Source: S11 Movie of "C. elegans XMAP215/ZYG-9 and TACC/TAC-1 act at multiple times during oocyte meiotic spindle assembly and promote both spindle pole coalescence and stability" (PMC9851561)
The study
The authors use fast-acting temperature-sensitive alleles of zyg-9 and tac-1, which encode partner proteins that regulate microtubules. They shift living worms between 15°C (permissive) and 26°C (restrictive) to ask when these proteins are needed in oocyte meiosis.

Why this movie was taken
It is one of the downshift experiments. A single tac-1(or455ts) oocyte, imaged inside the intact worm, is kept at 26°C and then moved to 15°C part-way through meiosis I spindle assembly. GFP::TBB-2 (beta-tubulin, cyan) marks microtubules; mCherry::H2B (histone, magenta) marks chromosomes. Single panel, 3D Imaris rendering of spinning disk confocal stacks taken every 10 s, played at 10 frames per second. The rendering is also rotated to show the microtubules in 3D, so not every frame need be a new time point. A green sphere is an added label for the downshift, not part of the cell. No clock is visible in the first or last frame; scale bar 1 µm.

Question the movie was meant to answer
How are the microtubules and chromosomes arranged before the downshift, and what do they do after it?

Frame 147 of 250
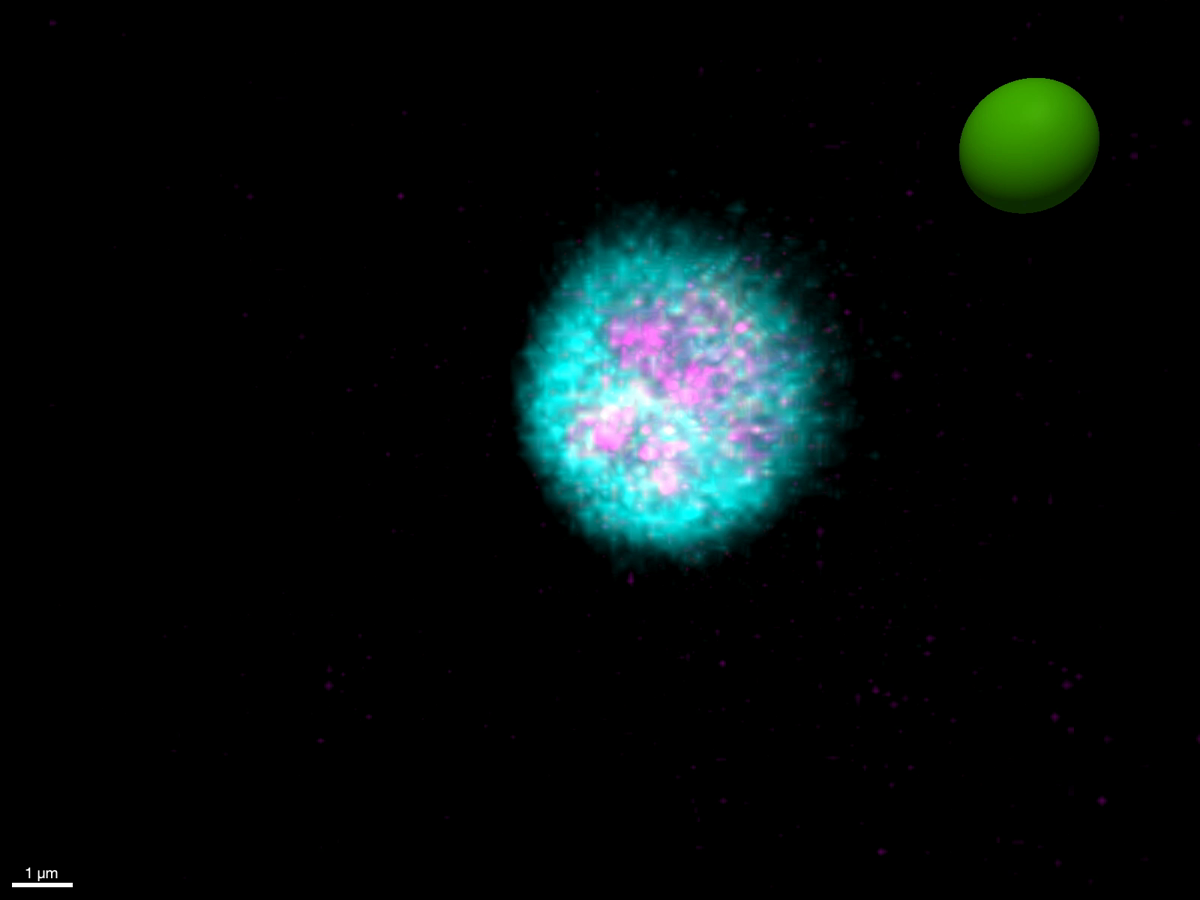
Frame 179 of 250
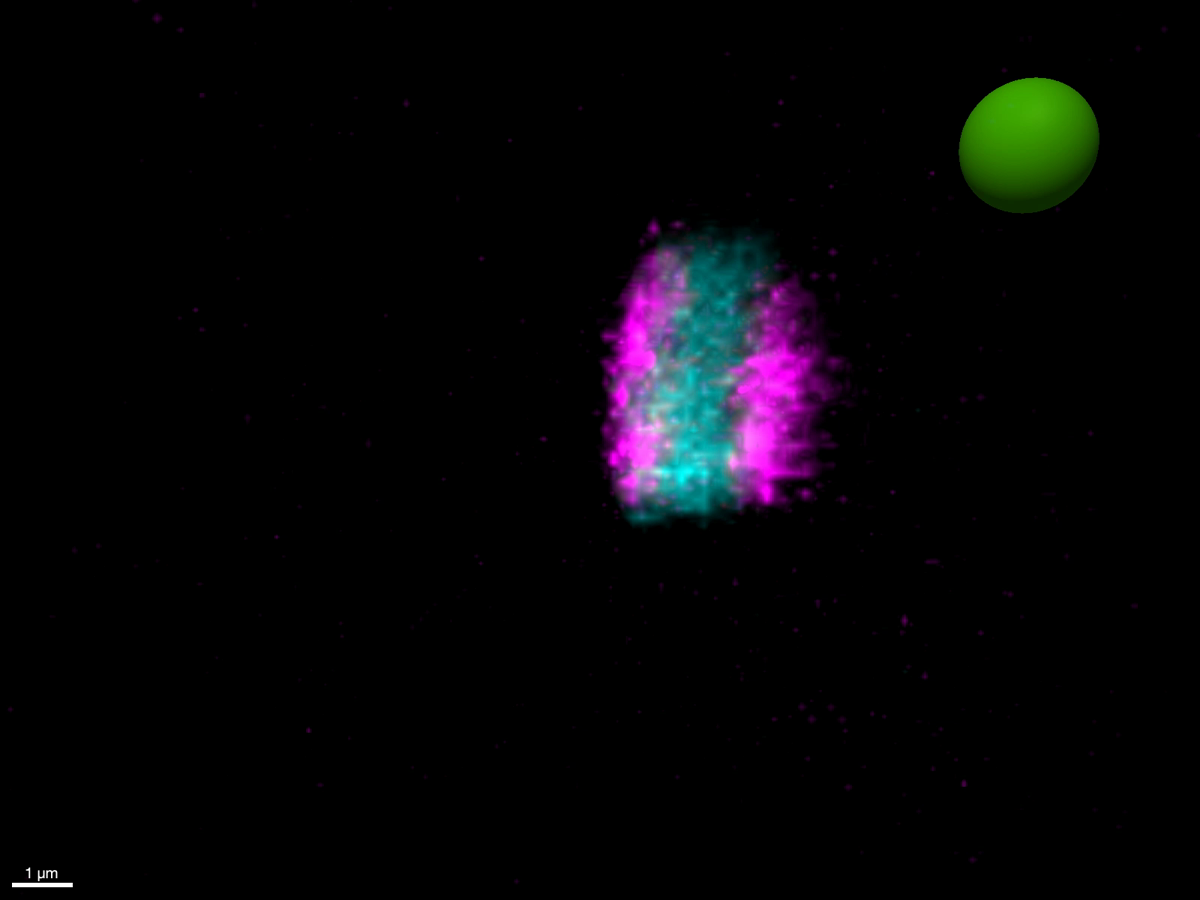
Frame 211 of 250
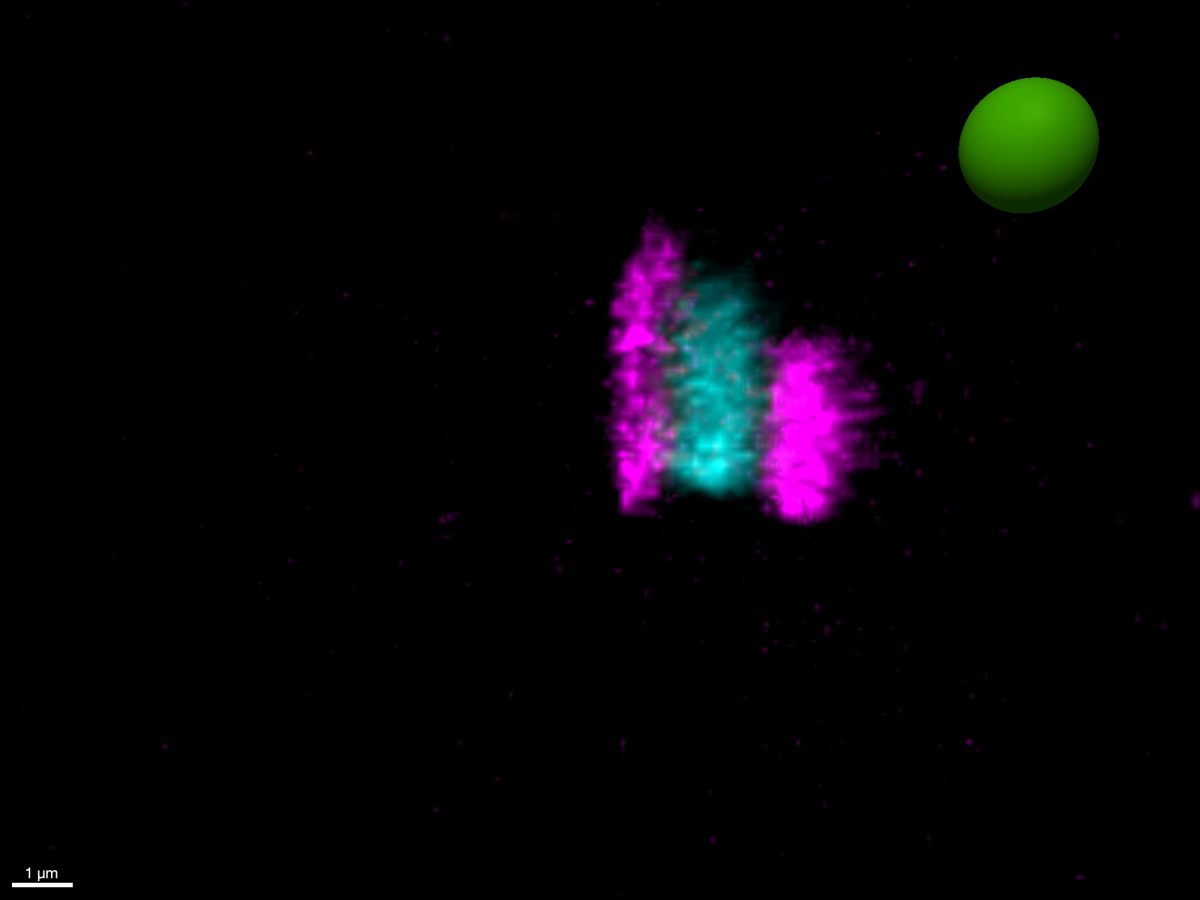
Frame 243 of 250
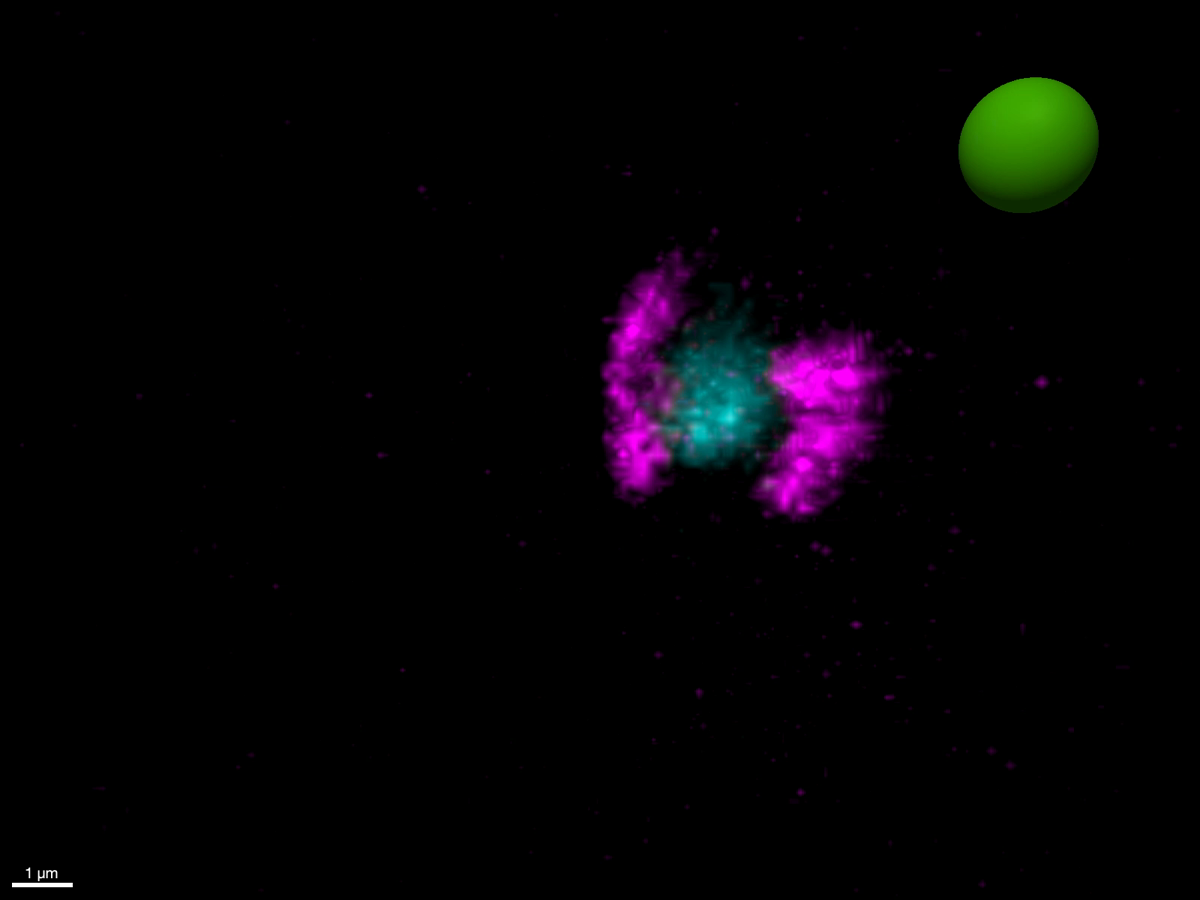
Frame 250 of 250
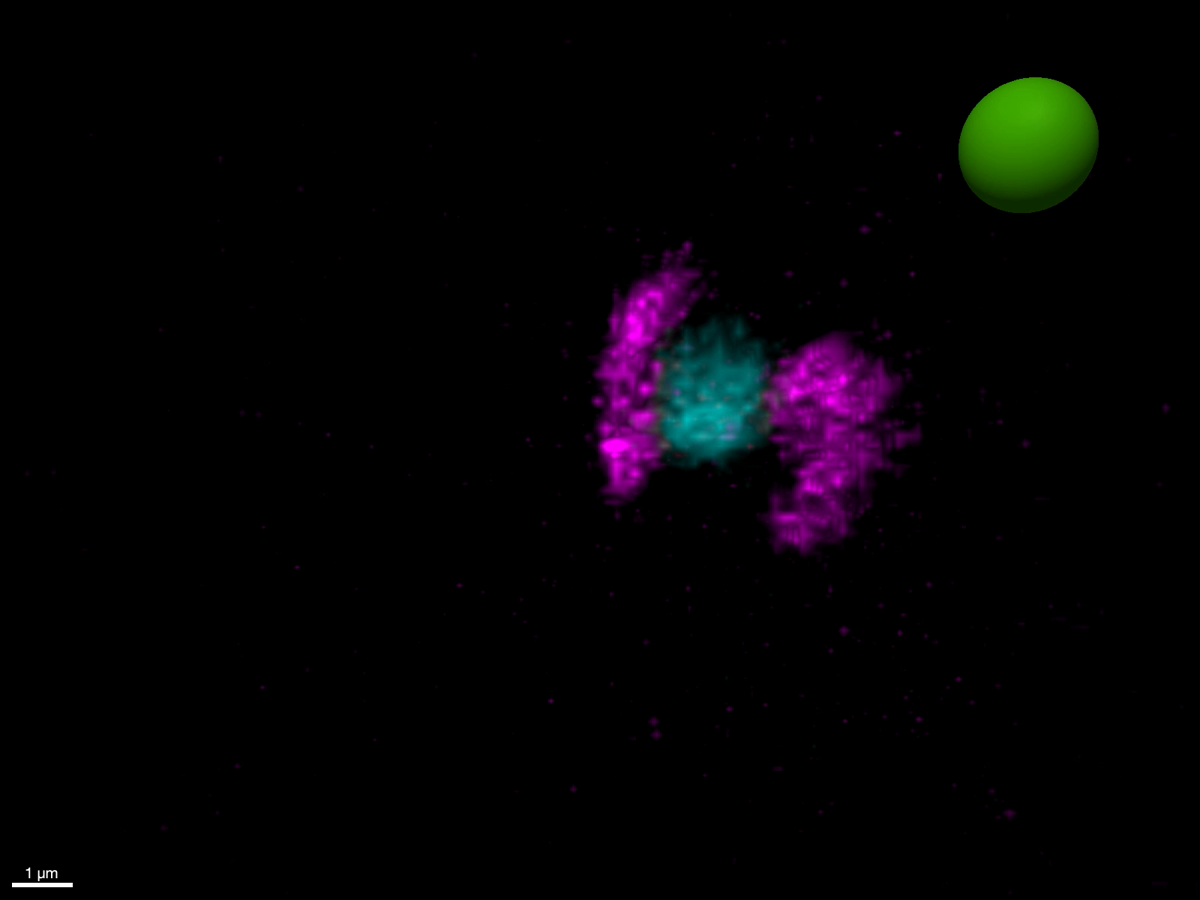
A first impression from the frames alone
The gap between the sets nearly stops widening after about frame 211, although their centres keep moving apart. Seen, estimated by eye against the scale bar: the clear space between facing H2B edges grows from about 1.2 µm at frame 179 to about 1.7 µm at frame 211, but is only about 1.8-2 µm at frames 243-250. The tubulin block keeps nearly the same width between the sets. Meanwhile one set becomes broader and bent. Inference: much of the late rise in centre-to-centre distance may be change in chromosome shape or tilt, not movement apart. Segregation may have nearly stalled while microtubules were lost from the ends of the central array. In normal oocytes, central spindle microtubules push the sets apart (PMC5684144), so a fixed-width, shrinking block suggests weak elongation. Cooling may also slow it.

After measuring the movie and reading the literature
Late gap stalls only beside the microtubules
In one slowly dividing worm egg cell the two chromosome sets kept separating after frame 211, but from about frame 225 the gap beside the remaining microtubules hardly changed in two of three measurements while it went on opening where no microtubules were left.

During meiosis I in this tac-1 oocyte, after the shift to 15°C, two chromosome plates separate with a block of microtubules between them. The first reader proposed that the gap nearly stops widening after frame 211 while the centres move on.

That contrast, as worded, came out against the claim. The inner gap was 1.17 µm near frame 179, 1.60 near 211 and 2.09 at the end. After frame 211 it widened at 13.4 nm per frame, as before (13.7), while the centres moved apart at 6.9, or 15.8 along the separation axis only. The three thresholds agree that there is no general stall. The actual pause ran from about frame 195 to 217.

A narrower version survives in this oocyte. From frame 225 the gap in rows still filled by microtubules is flat at two of three thresholds, but grows at the strictest. The nearest distance is flat at all three. Rows outside the block open at 20-30 nm per frame at all three, and the right set becomes cup-shaped. Shape change therefore probably adds to the late centre movement. The rise just after frame 211 has another source, a sideways shift of about half a micron. Tilt out of the plane cannot be tested without the 3D stack.

The same script on the two other downshifted tac-1 oocytes found no plateau in 2 of 2: their in-block gaps widen at 64-76 nm per frame to the end, in step with their centres. They also answer the block-width argument, because their blocks kept nearly constant width while their gaps opened to about 2.3 µm. A narrowing array is normal in late anaphase.

This oocyte's pace is distinct: about 0.10 µm per minute against 0.33 and 0.41 in those siblings. Even its fastest stretch was slower. They were cooled too, so cooling alone is unlikely to be the cause. Weak pushing, residual tac-1 loss and poor health are untested, and a 15°C control with this marker is not available as a movie.

The paper shows this oocyte in S5G, with the cupped set and small block in its last panel, 920 s after the anaphase panel. It counts chromosome sets; I found no gap or speed measurement in the passages searched. The nearest work, PMC5684144, shows central-spindle pushing and measures centroids. Slow or bent anaphase spindles and two-speed segregation are also published.

Conclusion: one slow oocyte, with a threshold-dependent local plateau and bending of one set; not a stall from frame 211, and not shared by its siblings.

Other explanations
1. Out-of-plane tilt of a set in a fixed view (about 20%). For: the right set changes outline and dy moves and returns within about 30 frames. Against: the left plate stays about 0.75 µm thick in projection, but this constrains only the left set. Not excluded.

2. Threshold effect as the whole cause of the block plateau (about 15%). For: absent at 55%. Against: nearest distance is flat at 3 of 3, and the outside-block opening exceeds the in-block change at 3 of 3.

3. Cooling alone as the cause of slowness (about 5%). Two of two cooled siblings were 3-4 times faster.

4. Residual tac-1 defect, or an unhealthy oocyte or worm: cannot tell with one oocyte. The paper reports normal dynamics for the mutants kept at 15°C.

5. A normal pause before a fast phase, cut off by the end of the movie: possible. S9 has a slow spell near f242-251 (axial gap 0.84 to 0.82 µm) before faster opening, but this oocyte's late phase is much longer.

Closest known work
Nearest: PMC5684144 (opened, passages): inter-chromosomal central spindle microtubules push sets apart in C. elegans oocytes. Same process; it measures distance between chromosome-mass centroids, not inner edges, in the passage read. Left as new: only the in-block versus outside-block contrast in one slow oocyte.

PMC9851561 (source, opened, passages): same oocyte and end shape; no gap time course.

PMC10775986 (opened, passages): ZYG-8 depletion slows anaphase B, loss of crosslinkers gives faster, bent spindles. Similar outcomes, other genes; there the spindle bends, here a chromosome set does.

PMC8225387 (opened, passages): microtubules fall from 3317 in mid to 1511 and 1306 in late anaphase I while spindle length goes from 2.7 to 4.5 and 5.1 µm. A shrinking array is normal.

PMC6679583 (opened, passages): cites two phases of segregation with different speeds, and ablation of the central spindle stopping segregation.

PMC11364988 (abstract only): anaphase velocity regulated by DLGR-1. PMC7577052 (anaphase pulling forces) is not in the open collection, so not checked.

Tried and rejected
First segmentation used a 1.5 µm window and cut the ends of the 3-4 µm plates; replaced for the main movie. Sibling whole-anaphase rates still use it and are approximate; a wider window gave similar or higher late rates. The centroid-axis gap in the main movie falls at f225-250 (-26 nm/frame) because the axis swings back after the sideways shift; not used as evidence of a closing gap. S1 was not used for rates. Frames 1-49 (rotation) were not used. Constant block width as evidence for weak pushing was rejected by both siblings.

